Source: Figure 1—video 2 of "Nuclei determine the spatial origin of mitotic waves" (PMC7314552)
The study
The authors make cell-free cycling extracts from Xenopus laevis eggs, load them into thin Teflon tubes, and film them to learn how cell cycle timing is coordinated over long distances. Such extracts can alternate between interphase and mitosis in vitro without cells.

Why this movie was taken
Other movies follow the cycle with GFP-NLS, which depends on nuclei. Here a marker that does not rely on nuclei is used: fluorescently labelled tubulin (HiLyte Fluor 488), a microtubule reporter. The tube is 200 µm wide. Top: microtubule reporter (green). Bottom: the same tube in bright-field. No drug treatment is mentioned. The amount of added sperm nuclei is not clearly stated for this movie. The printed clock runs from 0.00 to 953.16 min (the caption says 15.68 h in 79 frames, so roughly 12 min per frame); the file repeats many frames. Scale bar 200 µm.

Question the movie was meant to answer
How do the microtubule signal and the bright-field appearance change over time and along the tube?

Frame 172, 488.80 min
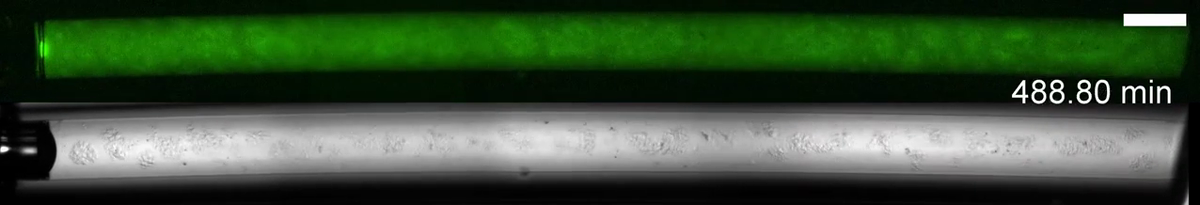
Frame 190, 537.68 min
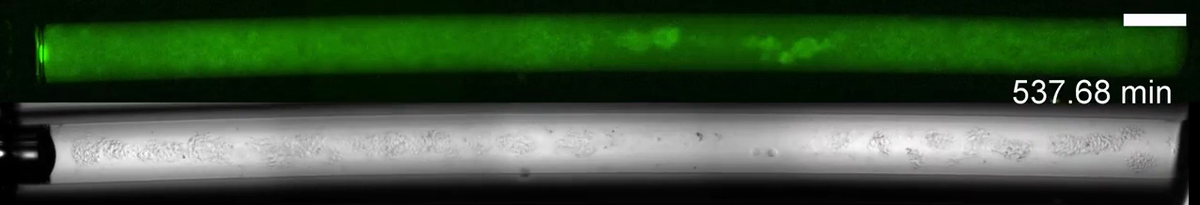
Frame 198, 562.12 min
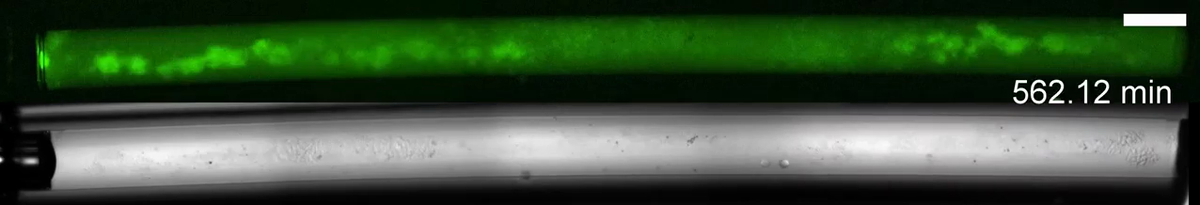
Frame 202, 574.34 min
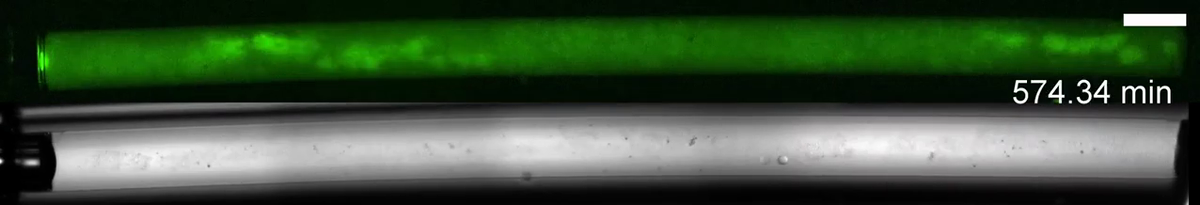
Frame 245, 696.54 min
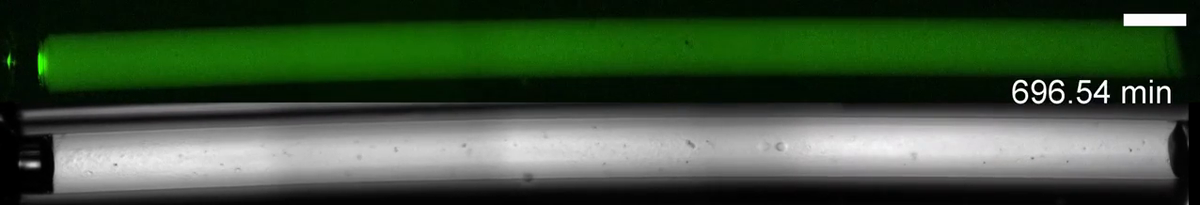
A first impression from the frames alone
The last interphase collapses without a mitosis, in a different spatial order from all earlier rounds. Seen: at 599 min soft tubulin patches and nuclear clusters remain beside the bubble and in the middle, while the far-end portion is already smooth. By 623 min tubulin is even everywhere, and no foci appear at any sampled time. Mitoses started between the middle and the far end and spread both ways; this loss runs from the far end toward the bubble and spares the usual origin at first. The far end was also the last to hold mitotic foci (574 min) and shows no clear return of patches at 587 min. It may therefore never have rebuilt interphase, so the true travelling loss may cover only about 2.5 mm (origin side to bubble) in about 24 min. That is shorter than the 3.5 mm in the notes, but still roughly 100 µm/min, faster than the mitotic fronts seen here and the apoptotic speed cited in the notes. Near-simultaneous energy failure, several apoptotic starts, or abnormal Cdk1 re-activation without spindle assembly could explain it (inference).

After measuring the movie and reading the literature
Dying frog egg extract abruptly loses its microtubules
After its last normal division wave, the extract in this one tube began another interphase and then, without spindles, lost its microtubule pattern for good along 3.5 mm within about 36 minutes, far end first and faster than one published-speed death wave would allow; the cause was not measured.

What is not known comes first. No caspase, ATP or Cdk1 reporter was used, and images are 12.22 min apart, so neither the cause nor the starting points can be shown.

What is seen is one event in one tube. The last mitosis passes at about 538-574 min. Interphase tubulin patches return at 587 min, also at the far end, though more weakly (0.34-0.81 of earlier contrast). At 599 min the far end is smooth (5 of 5 bins at or below 0.19); at 611 min most of the rest is reduced; at 623 min 21 of 21 bins are flat and stay flat. Nuclear clusters in bright-field outlast most of the tubulin contrast.

It does not look like mitosis. The same sampling caught foci in 33 of 36 bins in each of the last two rounds and in 0 of 36 during the loss. Early rounds were poorly detected (19-33%), so this argues only against spindles like the late ones. The order differs from the last three clear rounds; earlier ones cannot be judged.

The loss was fast. A far-end front fits best at 181 µm/min (139-257), against an rms of 0.45 at 30 µm/min. Thinning Video 1 to the same sampling still returned 30-45 for its right arm, so coarse sampling alone does not create the high value. Three origins at 30 µm/min fit about as well as one fast front, and two at 60 fit better, so origins remain open.

Irreversible loss repeats in both tubulin tubes of Video 1, but the order does not. The ~30 nuclei/µl tube loses texture from mid-tube, its right arm at about 29-39 µm/min and its left arm faster; the nuclei-free tube is near-synchronous.

Extract death is very likely (about 90%). I commit to apoptosis from several origins, at only about 50%, because the main tube is faster than one such wave; near-simultaneous failure is close behind (35%).

The source paper does not discuss the event; Fig. 1C ends as it begins. The nearest opened paper, PMC11237086, already attributes terminal loss of microtubule fluorescence in such tubes to apoptosis. What is left as new is only the apparent speed and far-end-first order, in one tube.

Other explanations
1. Nearly simultaneous local failure (energy exhaustion or a shared death timer), running as a graded phase-like sweep: about 35%. For: intermediate contrast along x=60-760 at 611 min, apparent 139-257 µm/min, near-synchronous nuclei-free tube, fast left arm; an energy-depletion model predicts period lengthening before the end (PMC5922972). Against: the ~30 µm/min right arm in Video 1; no ATP measured; local decay takes ~14 min (80 to 20%), so intermediate contrast alone is not proof of synchrony.
2. Mitotic entry without spindles and permanent M-phase arrest: about 8%. For: PMC11237086 reports mitotic arrest with depolymerised microtubules in its most concentrated extracts. Against: 25-60 min after the last mitosis when the previous interval was ~135 min; 0 of 36 bins with foci; bright-field clusters outlast tubulin contrast.
3. Brief ordinary mitosis missed between samples: <3%; interphase never returns.
4. Focus, bleaching or encoding artefact: <2%. Mean tubulin signal falls only about 5-10% from 587 to 623 min while contrast falls ~90%; dust remains visible in bright-field.

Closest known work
Nearest: PMC11237086 (opened, passages). Cycling Xenopus extracts in PTFE tubes with SiR-tubulin: 'a wave of apoptosis, which destroys the microtubule fluorescence, can be seen' in kymographs; mitotic front 60.2 µm/min, apoptosis about half. Same: terminal microtubule loss after several mitotic rounds in a thin tube. Different: induced apoptotic waves there were followed with a caspase reporter; here there is none, and the apparent sweep in one tube is faster. Only that apparent speed and order is left as new.
PMC7755385 (opened, passages): some replicates ceased cycling after a few cycles 'possibly due to apoptosis'; apoptotic waves can start at edges. The loss is not analysed.
PMC5922972 (opened, passages): energy-depletion model of slowing and limited lifetime in droplets; no spatial front.
Cheng and Ferrell 2018 (Science) is cited by these but I could not open it; it remains an unread lead.

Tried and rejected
One front at 30 µm/min: rejected in the main tube (rms 0.45 from the far end, 0.38 with a free origin), with a positive control recovering 30-45 in thinned Video 1 data. My earlier statement that two origins at 30 µm/min suffice: withdrawn, as that fit equals synchronous loss. Fixed delay after mitosis: rejected (about 25 min at the far end, 50-60 min beside the bubble). 'Far end never rebuilt': not supported for tubulin. Duration comparison went against a simple repeat: on the 12 min grid, Video 1 took about five steps to lose 34 of 34 bins, the main tube about three. Bright-field contrast in 50 px bins was unstable from dust. The first two Video 1 front metrics were noisy. GFP-NLS kymographs do not report microtubules; Video 2 was viewed in four frames only.

